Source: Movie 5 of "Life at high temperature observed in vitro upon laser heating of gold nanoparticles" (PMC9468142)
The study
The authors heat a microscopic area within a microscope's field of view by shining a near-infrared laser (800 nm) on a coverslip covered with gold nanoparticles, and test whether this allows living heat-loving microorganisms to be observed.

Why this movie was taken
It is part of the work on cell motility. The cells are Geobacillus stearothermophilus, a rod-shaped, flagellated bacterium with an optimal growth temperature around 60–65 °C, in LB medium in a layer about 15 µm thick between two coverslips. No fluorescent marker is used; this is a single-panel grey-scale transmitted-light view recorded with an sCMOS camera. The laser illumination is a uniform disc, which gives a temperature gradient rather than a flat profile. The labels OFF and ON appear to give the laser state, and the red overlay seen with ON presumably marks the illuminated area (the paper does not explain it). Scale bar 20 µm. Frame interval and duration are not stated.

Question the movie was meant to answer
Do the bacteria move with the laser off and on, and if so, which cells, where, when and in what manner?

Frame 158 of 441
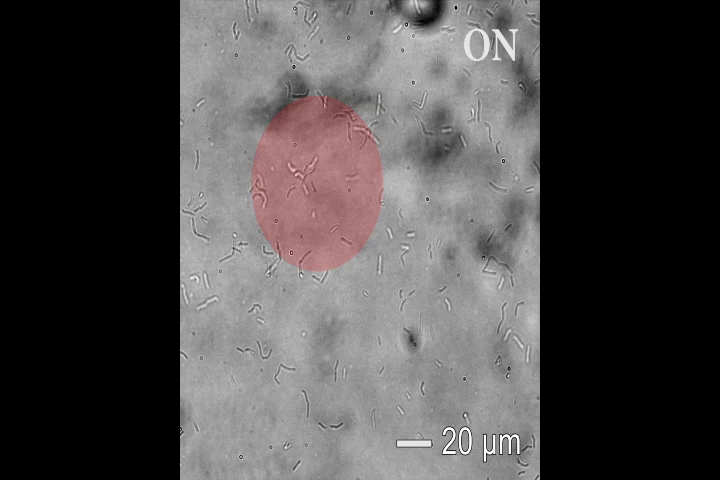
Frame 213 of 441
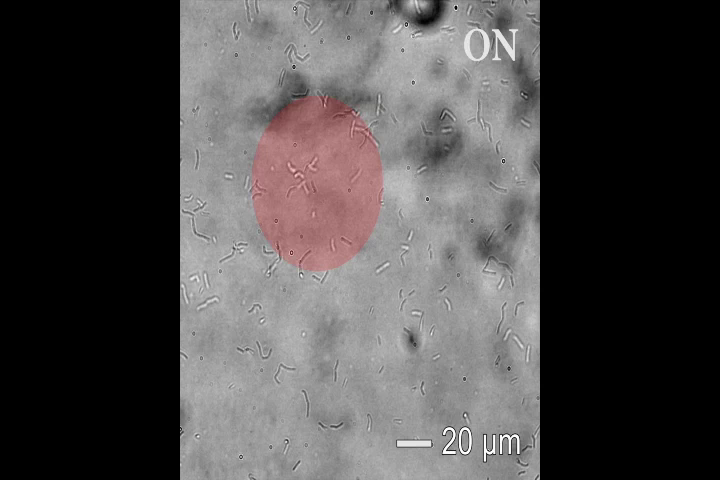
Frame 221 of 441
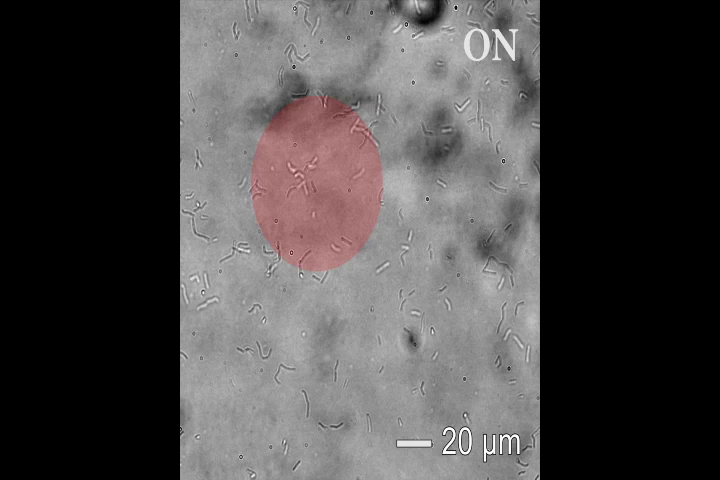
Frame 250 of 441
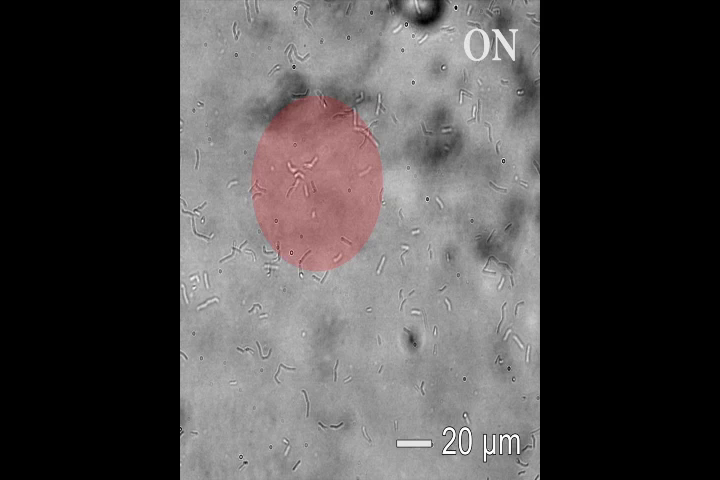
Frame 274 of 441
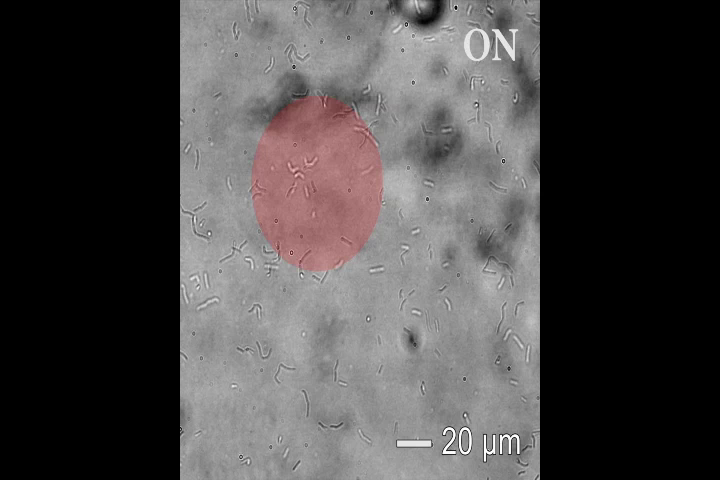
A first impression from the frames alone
Swimming is concentrated around the illuminated disc, not in it. Seen: one clear swimmer starts inside and leaves. Nearly all later runs lie outside, roughly 40-90 µm from the disc centre, while inside cells only tilt, pivot or creep. Established: swimming has an upper as well as a lower temperature limit. Inference: the band may be the temperature window for swimming, with the centre too hot. The alternatives are a lack of free cells inside because they were expelled or stuck, or thermotactic avoidance. No temperature is given for this movie.

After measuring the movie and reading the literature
Heated disc soon holds no visible swimmers
When the heating laser comes on, two or three bacteria swim inside the heated disc, one of them through its centre, and leave; afterwards swimming is seen only outside, but with so few cells left inside the movie cannot say whether the centre is too hot for swimming.

What cannot be tested comes first: this movie has no temperature map, no second laser power and no repeat, so heat as the cause cannot be decided. The expected test of prompt emptying was run and went partly against my explanation.

The first reader saw swimming around the illuminated disc rather than in it, and suggested that the centre may be too hot. The late pattern is real. The early part is undercounted.

With the laser off, one track moved more than 8 µm in 16 frames; with it on, 34 did. In the first seconds after switch-on, 3 of 10 track fragments inside the disc swim, against 9 of 37 at 39-90 µm (p=0.70). One cell swims within about 1 µm of the disc centre and on to about 80 µm. The paper's Fig. 5b shows a swimmer at this same cluster. So immediate heat block is unlikely, on the strength of one to three cells.

From frame 171 there are no swims inside away from a stuck cluster (0 of 624 windows), against 406 of 3528 at 55-90 µm. By fragment this is 0 of 14 against 14 of 55 in the 39-90 µm band, p=0.057, and 0 of 14 against 13 of 42 at 55-90 µm, p=0.025. Fragments are not individual cells, so these p values are optimistic.

Why? My best explanation is small numbers: the few inside swimmers leave, and the rest are non-swimmers that mostly drift outward (30 of 32 slow tracks), as the paper says free cells do. Against it, free cells inside did not fall promptly: 3, 3, 4, 4 per block early on, 2-3 with the laser off, and 0-2 only later. For frames 170-224 there were therefore free cells inside that did not swim. With 4-6 such cells, no swimmer is expected 9-32% of the time if a quarter to a third swim. Delayed heat inhibition fits too. Avoidance is not shown: 0 of 13 outside tracks entered, where random directions predict about one, P(0)=0.29.

The disc is 10.6% of the field and the overlay dims contrast inside it. The paper plots no spatial distribution; the legend promises isotherms, absent from the file. The nearest other opened paper shows the motile fraction of B. subtilis falling from 61% at 44 °C to 6% at 61 °C, so an upper limit is known in kind.

Verdict: a late pattern that is seen, with cause untested; small numbers about 55%, delayed inhibition about 20%. A power series with mapped temperature and fresh free cells would decide it.

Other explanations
1. Swimming blocked at once by heat in the centre: about 3%. 1 cell swims through the centre, and 3 fragments swim inside early.
2. Delayed inhibition: swims for seconds, then stops in the hottest zone: about 20%. For: 0/624 late windows, and 3-4 free non-swimming cells inside at frames 164-223. Against: the centre-crossing cell kept swimming outside; these few cells were not seen to swim and then stop.
3. Thermotactic avoidance: about 10%. For: fast segments are outward in 78% (r<39), 92% (39-55), 57-61% (55-90), and late swims are rare at 39-55 (15/1106, 2 tracks). Against: cells starting inside can only leave, drift adds to it, re-entry test not significant.
4. Detection bias from the overlay: real (0.67 contrast), cannot fully be excluded for faint cells, but swimmers were detected inside early with the same settings. About 5%.
5. Inside cells adhere or are otherwise non-motile individuals: overlaps with the main explanation; remaining about 7%.
The outer fall-off (123/6100 beyond 90 µm) fits a need for warmth, as does the OFF phase, but rests on few cells.

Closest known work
PMC9468142 (source, opened): same movie; reports heat-activated swimming, outward thermophoresis and loss of swimming or free cells. Left over: the spatial counts here.
PMC9069135 (nearest other paper, opened): B. subtilis motile fraction 20% at 28 °C, 61% at 44 °C, 6% at 61 °C, <1% at 66 °C. Same: an upper temperature limit for the motile fraction. Differs: mesophile, uniform bulk heating. Left over if the rival were true: such a limit in G. stearothermophilus within one microscopic gradient, which this movie does not establish.
PMC5578741 (E. coli thermotaxis) and PMC7644619 (laser thermophoresis of beads and Jurkat cells): abstracts only.

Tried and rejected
First detection script gave no output; rerun. A 6-frame speed threshold flags OFF jitter (37 segments >4 µm); 16-frame net displacement used instead. Simple prompt depletion of all free cells was tested and came out against. Fast late events at r 9-11 are jitter at the stuck cluster. A 2.9 µm/frame burst at the centre is not claimed, because the outline merges with the cluster. Individual-cell Fisher test used hand-assigned counts, 2-3 of about 7 inside against at most 13 of 36 outside, p=1.0; it covers the whole ON phase. A textbook heat model was not used to assign temperatures.

